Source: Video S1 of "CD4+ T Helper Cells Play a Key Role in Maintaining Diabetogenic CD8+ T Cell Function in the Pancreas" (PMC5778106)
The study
The authors use intravital two-photon microscopy of the surgically exteriorised pancreas in anaesthetised mice to study how islet antigen-specific CD8+ and CD4+ T cells behave during the onset of autoimmune diabetes.

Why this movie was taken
It is the basic recording of both T cell types together with beta cells. The host is a sublethally irradiated InsHA-mCherry mouse, whose beta cells express influenza hemagglutinin (HA) and mCherry (red). It received HA-specific Clone 4-GFP CD8+ T cells (green) and HNT-CFP CD4+ T cells (blue), and was filmed at day 8 post-transfer, around an islet. The movie opens with a title card, followed by a single panel. Each image is a 204 µm z-projection; the field is given as 250 × 250 µm. Stacks in the study were taken every 30 s to 1 min; total elapsed time is 18.75 min, with a clock at lower left. Playback is 7 frames/s.

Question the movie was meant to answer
Where are the CD8+ and CD4+ T cells relative to the beta cells, and how does each type move inside the islet and in the surrounding exocrine tissue?

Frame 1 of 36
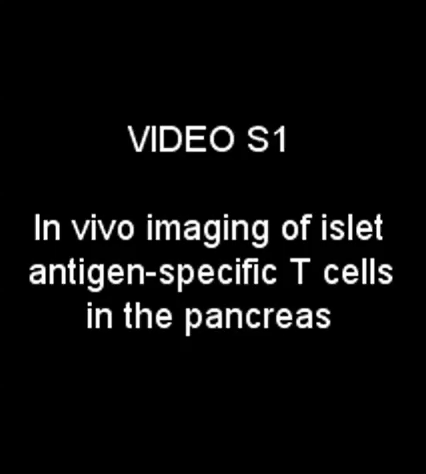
The system is a pancreatic islet under attack by T cells. An islet is a compact, richly vascularised cluster of endocrine cells, mostly insulin-secreting beta cells, embedded in enzyme-secreting exocrine acini. Here the beta cells make influenza HA as a stand-in self-antigen, and mCherry marks them. Clone 4 CD8+ T cells (GFP) recognise HA peptide on MHC class I, which beta cells themselves can present, so they can engage and kill their targets directly. HNT CD4+ T cells (CFP) need peptide on MHC class II, which is known from other work to be displayed mainly by islet macrophages and dendritic cells, unlabelled here. Sublethal irradiation empties lymphoid space and favours expansion of the transferred cells. In such transfers, T cells are typically primed in the pancreatic lymph node, then enter the pancreas from blood.

Day 8 should therefore catch effector cells already in the tissue. Their movement is the readout: antigen recognition usually slows or arrests a T cell, whereas searching cells keep crawling, guided by chemokines, vessels and matrix. The recording asks whether the two types behave differently inside the islet and in exocrine tissue.

This opening frame is only the title card, so it shows no cells, and the degree of infiltration and beta cell loss cannot yet be judged.

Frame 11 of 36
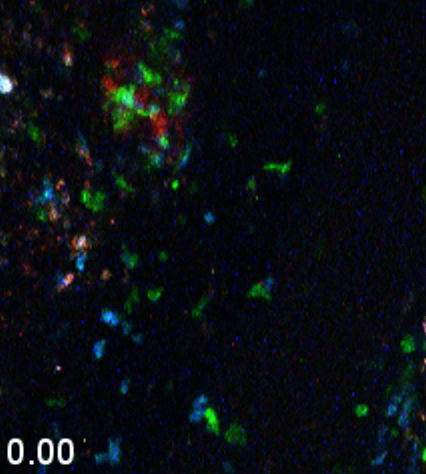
The islet is already heavily infiltrated when the recording starts. The mCherry-positive beta cells form a small, patchy cluster roughly 50 µm across, and Clone 4 CD8+ T cells are packed among and around them. This fits effector cells collecting where HA is presented, possibly directly by the beta cells. The gaps in mCherry could mean beta cell loss, but T cells lying over them, uneven expression or a peripheral cut through the islet would look similar.

HNT CD4+ cells lie mainly along the islet border and through the exocrine tissue, with some signal within the islet. Many CD8+ cells are also outside, so infiltration extends well beyond the beta cells. One exocrine CD8+ cell is drawn out to about 17 µm, a shape typical of crawling, while others are rounder. A few CD4+ and CD8+ cells sit side by side, perhaps sharing an unlabelled antigen-presenting cell or a path, though the deep projection can fake contact. Cells bright in several channels are probably autofluorescent. The clock reads zero, so motility cannot yet be judged.

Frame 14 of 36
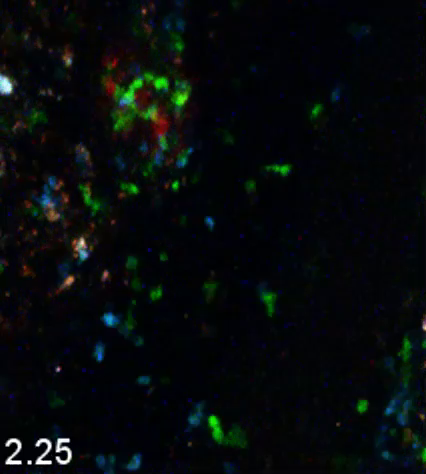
Over these 2.25 minutes, the T cells mostly change shape and shift locally. Around the mCherry-positive beta cells, Clone 4 CD8+ cells stay clustered and rearrange into a clearer arc hugging one beta cell patch. This fits cells held near antigen while still probing, although crowding alone could confine them. The mCherry patches keep their layout, so no beta cell loss is evident.

Exocrine cells behave unevenly. One HNT CD4+ cell below the islet travels roughly 11 µm, mostly after the first 45 seconds, about 5 µm/min, while two CD4+ neighbours barely move. In the adjacent CD4+/CD8+ pair, the CD8+ body extends and shifts about 9 µm, yet the two stay close, perhaps through a shared unlabelled partner. The elongated CD8+ cell remains in place, so its shape did not signify crawling as I suggested; it may be anchored or moving in depth. Outside the islet, then, paused and crawling cells coexist in the same tissue. Motion alone cannot tell which pauses come from antigen recognition and which from adhesion or ordinary stop-and-go crawling.

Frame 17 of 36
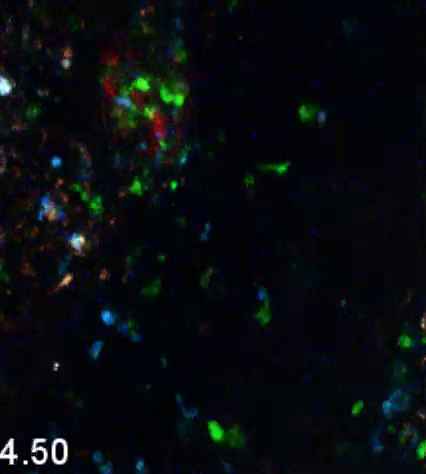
The T cells now separate more clearly into holders and movers. In the islet, Clone 4 CD8+ cells break up their arc: one slides about 7 µm to join a neighbour at the islet edge. They still remain among the mCherry-positive beta cells, whose patches keep their layout. Short moves between nearby sites fit local probing of antigen-bearing targets better than firm arrest, though crowding could also limit range. Islet HNT CD4+ cells are steadier: one among the beta cells and two at the lower border keep their places to within about 3 µm, as expected if antigen-presenting cells hold them. No killing is evident.

In exocrine tissue, another CD4+ cell leaves a cluster near the islet, travels about 12 µm and rounds up, now roughly 25 µm from the cluster's centre. Farther out, one travels about 15 µm (roughly 7 µm/min) and ends beside a CD8+ cell. One approach may be chance or a shared path, and depth is uncertain.

The earlier CD4+/CD8+ pair stays together while its CD8+ cell shifts and reshapes. The elongated CD8+ cell keeps its position while its tail lengthens, which favours tethering over travel in depth.

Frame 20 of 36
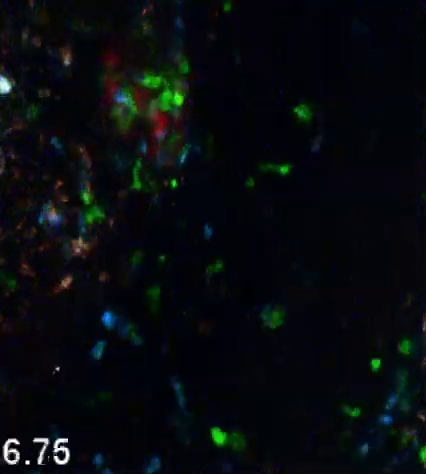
Contacts between the two T cell types in the exocrine tissue now look transient. Near the elongated CD8+ cell, an HNT CD4+ cell leaves its Clone 4 CD8+ neighbour and stretches as it crawls about 15 µm in 2.25 minutes, while the CD8+ cell barely shifts. Close pairing there need not mean stable engagement. The CD4+ cell that rounded up beside the islet dims, elongates and moves on by about 11 µm, so rounding was only a pause.

Just outside the islet, a compact CD8+ cell sends a process toward the beta cells until it spans nearly 20 µm, its base still in place. This could be directed migration or probing along a vessel or matrix strand.

Inside, CD8+ cells briefly close into a near-ring around one mCherry patch, then its top cell stretches along the patch toward the edge cluster. The patch persists, so no killing is evident. Far from the islet, a bright CD8+ cell appears within 45 seconds, perhaps carried in by blood or rising from dimmer depth.

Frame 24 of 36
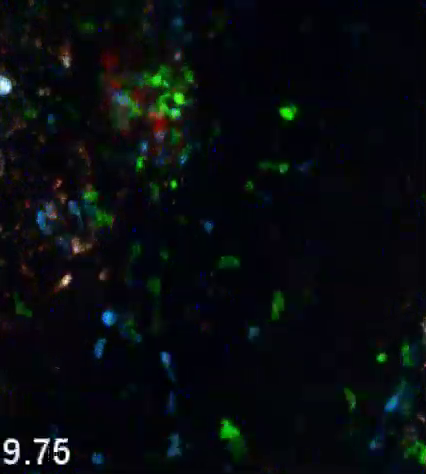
Outside the islet, HNT CD4+ cells are the clearest movers. Below it, two of them crawl roughly 14 and 18 µm in 3 minutes (5 to 6 µm/min), and by the end they and a third lie nearly in single file, so they probably share a vessel wall or matrix track. Other CD4+ cells nearby stay put.

Mixed contacts keep breaking. One CD4+ cell overlapping a Clone 4 CD8+ cell separates until they are about 20 µm apart, while another crawls toward the still-fixed elongated CD8+ cell.

The CD8+ cell that extended toward the islet now draws in its rear by about 10 µm while its front holds. This supports a crawling step over simple probing, and it brings the cell to within about 9 µm, centre to centre, of a CD4+ cell that has held its place at the islet's lower border. A bright CD8+ cell farther out also shifts about 8 µm toward the islet.

At the islet edge, CD8+ cells open within 1.5 minutes into a small ring around an unlabelled centre, while one bright member barely moves. They may surround an antigen-presenting cell, a vessel or a beta cell without detectable mCherry. The main mCherry patches persist; weaker signal at the lower border may reflect overlap or depth, so killing is not shown.

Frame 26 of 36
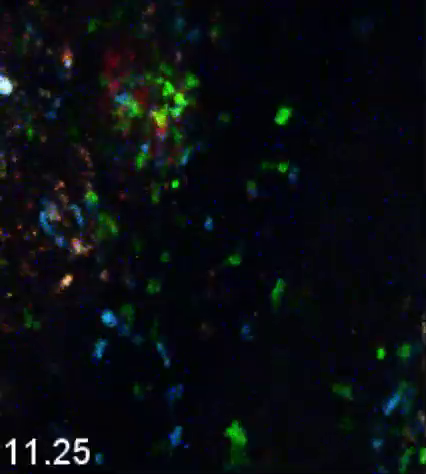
Clone 4 CD8+ cells keep regrouping at the islet edge without leaving it. The small ring breaks up, and GFP now overlaps a persistent mCherry patch, with the overlap already present after 45 seconds, though the picture sharpens at that step, so the change may have been less abrupt. This fits a CD8+ cell moving onto beta cells to probe them, although the deep projection could merely stack the two, and uptake of beta cell material cannot be told apart. No killing is evident. At the lower border, the CD8+ cell that crawled in from the exocrine side now touches, in projection, the CD4+ cell holding there.

In exocrine tissue, mixed contacts re-form as readily as they broke. One HNT CD4+ cell reaches the tethered, elongated CD8+ cell mostly in the first 45 seconds and then stays beside it; another crawls about 9 µm up to a smaller CD8+ cell. The CD4+ file below the islet slows: all three members shift only about 5 µm in 1.5 minutes, so shared paths do not ensure steady travel.

Farther from the beta cells, CD4+ cells curve around an unlabelled space roughly 25 µm wide, probably a vessel, duct or acinus.

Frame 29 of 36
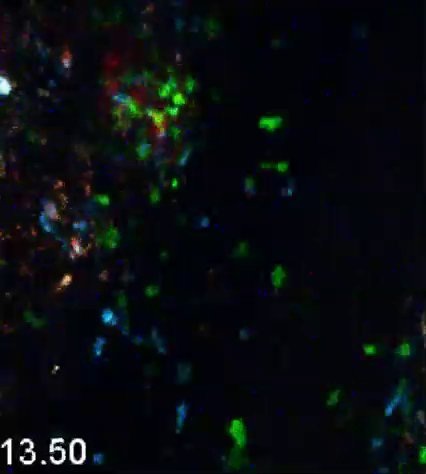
The T cells below the islet resume travelling, while Clone 4 CD8+ cells inside it hold near the beta cells. The lower two HNT CD4+ cells of the file climb about 11 and 14 µm toward the islet in 2.25 minutes (5 to 6 µm/min), and the lowest stretches out as it moves, mostly in the last 1.5 minutes. Their slowdown was therefore a pause; the middle cell's dimming probably reflects a change in depth.

At the islet's lower border, the CD8+ cell that crawled in from the exocrine tissue draws fully over the stationary CD4+ cell, having come about 19 µm over some 9 minutes while the CD4+ cell kept its place. It may have been drawn to a site that already held the CD4+ cell, such as an antigen-presenting cell, though stacking in depth is possible.

Other CD8+ cells crawl too: the bright one outside the islet elongates and moves about 9 µm toward it. The tethered CD8+ cell keeps its place while its CD4+ neighbour slips about 9 µm away, another loose contact.

GFP still overlaps the same mCherry patch, fitting a sustained interaction, but killing is not shown. The CD4+ arc farther out opens on one side, so at least part of it was mobile cells.

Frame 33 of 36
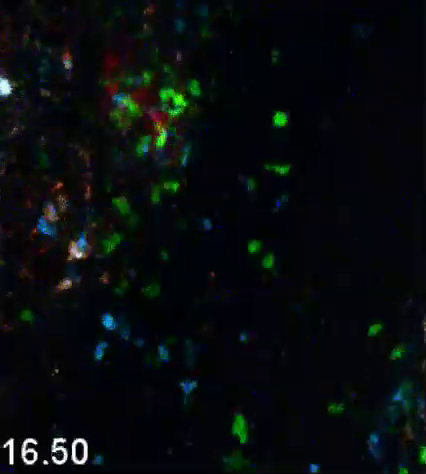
Inside the islet, Clone 4 CD8+ cells keep scanning beta cells without visibly destroying them. The one overlapping the mCherry patch slides steadily about 12 µm along it and still covers its lower part, while the upper part is uncovered with its mCherry intact. This suggests the cell was crawling over or above the patch, making beta cell loss or uptake of mCherry a weaker explanation for the earlier overlap. At the islet edge, CD8+ cells close into a ring again at the place where the earlier ring broke up, so something there may keep holding or drawing them back. Its centre has at most faint mCherry, so a weakly labelled beta cell remains possible. The CD4+/CD8+ pair at the lower border stays together, now side by side, a longer contact than most in the exocrine tissue.

In exocrine tissue, the lowest HNT CD4+ cell of the file climbs about 15 µm (roughly 5 µm/min), fastest at the start, and ends with a forked front, as if probing two routes. CD8+ cells move too: two close from about 25 to 12 µm apart, while the bright cell outside the islet rounds up and slips back about 6 µm, so its approach was not steady. The tethered cell stays put.

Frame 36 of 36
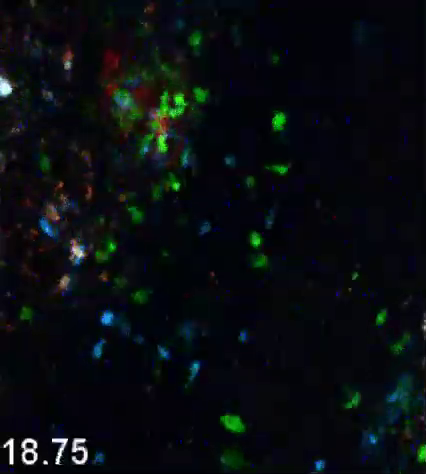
Clone 4 CD8+ cells at the islet edge open their ring once more, mostly in the last 45 seconds, when one member straightens into a strip and parts from the others. Repeated closing and opening fits local scanning around something that keeps retaining them, rather than stable arrest. The neighbouring mCherry patch is still present with CD8+ cells beside it and partly over it, and the lower-border CD4+/CD8+ pair stays together. Deeper inside, the CD4+ cell that has held its place among the beta cells now overlaps a CD8+ cell, possibly by stacking; the neighbour shifted, not the CD4+ cell.

Outside, the forked HNT CD4+ cell loses its fork and continues toward the islet as one stretched body, about 10 µm in 2.25 minutes, as if one route won. The two approaching CD8+ cells touch, then part slightly. Several other CD8+ cells shift about 10 µm, but the tethered one never leaves.

Overall, CD8+ cells near beta cells move locally, the few CD4+ cells resolvable at the islet hold their positions, and exocrine cells of both types range from stationary to migratory. Beta cell killing is not shown within these 18.75 minutes.

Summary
The pancreas holds two populations of islet-specific effector T cells with different antigen needs. Clone 4 CD8+ cells can recognise HA on beta cells directly, while HNT CD4+ cells need MHC class II, known mainly from islet macrophages and dendritic cells (PMC8318689; unlabelled here). At 0 min, CD8+ cells are already packed among a patchy mCherry-positive beta cell cluster, and both types are scattered through exocrine tissue. Over 18.75 min, the CD8+ cells at the islet regroup locally. They form an arc by 2.25 min and a small edge ring by 8.25 min, which breaks up, re-forms by 16.5 min and opens by 18.75 min. One overlaps an mCherry patch from about 10.5 min, then slides along it by 16.5 min, uncovering intact mCherry. Three CD4+ cells in and at the islet stay within about 3 µm. One CD8+ cell crawls about 19 µm in from the exocrine side, reaches one of them by about 11 to 12 min and stays to the end. In exocrine tissue, some CD4+ cells crawl at 5 to 7 µm/min with pauses, some CD8+ cells crawl too, and others of both types stay put. Mixed CD4+/CD8+ contacts there mostly form and break. Beta cell killing is not shown.

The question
The movie answers position fairly clearly and motility in part. CD8+ cells concentrate among and beside the beta cells, with many others in exocrine tissue; CD4+ cells lie mainly at the islet border and outside, with some inside (frames 11, 14 and 36). Islet CD8+ cells make short, confined moves (frames 14 to 36). The few CD4+ cells that can be followed in and at the islet hardly move at all (frames 14 to 36). Exocrine cells of both types range from stationary to migratory, with the clearest CD4+ travel in frames 20 to 36. Three islet CD4+ cells are too few to compare the types firmly. The 204 µm projection hides depth and can fake contact, and the speeds come from a few cells around one islet.

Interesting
First, CD8+ cells twice ring the same spot at the islet edge, whose centre has no or only faint mCherry. It could be an antigen-presenting cell, a vessel or a weakly labelled beta cell; the study's Video S2 caption describes several CD8+ cells on one beta cell. I am moderately sure of the rings in projection, unsure of the cause. A CD11c reporter, vessel dye and single optical sections would test it.

Second, islet CD4+ cells hold still while CD8+ cells shift around them, and one CD8+ cell crawls in and settles beside a held CD4+ cell. An antigen-presenting cell serving both is a guess. In the same study anti-MHC class II reduced CD4+ arrest (Video S6 caption), and in NOD islets antigen-specific CD4+ cells arrested with antigen-presenting cells more at early than later stages (work reviewed in PMC4983548). The same blockade filmed inside islets, with presenting cells labelled, would test it here.

Third, CD4+ cells below the islet crawl in near single file, some toward it, while an elongated exocrine CD8+ cell and, well away from it, two CD4+ cells keep their places throughout. The movers may follow a vessel or matrix strand, possibly with chemokine guidance; the holders may be kept by antigen on presenting cells, by adhesion, or be unhealthy. Both behaviours are clear, their causes unknown. Collagen and vessel imaging, chemokine receptor blockade, calcium reporters and non-specific control T cells would separate these.

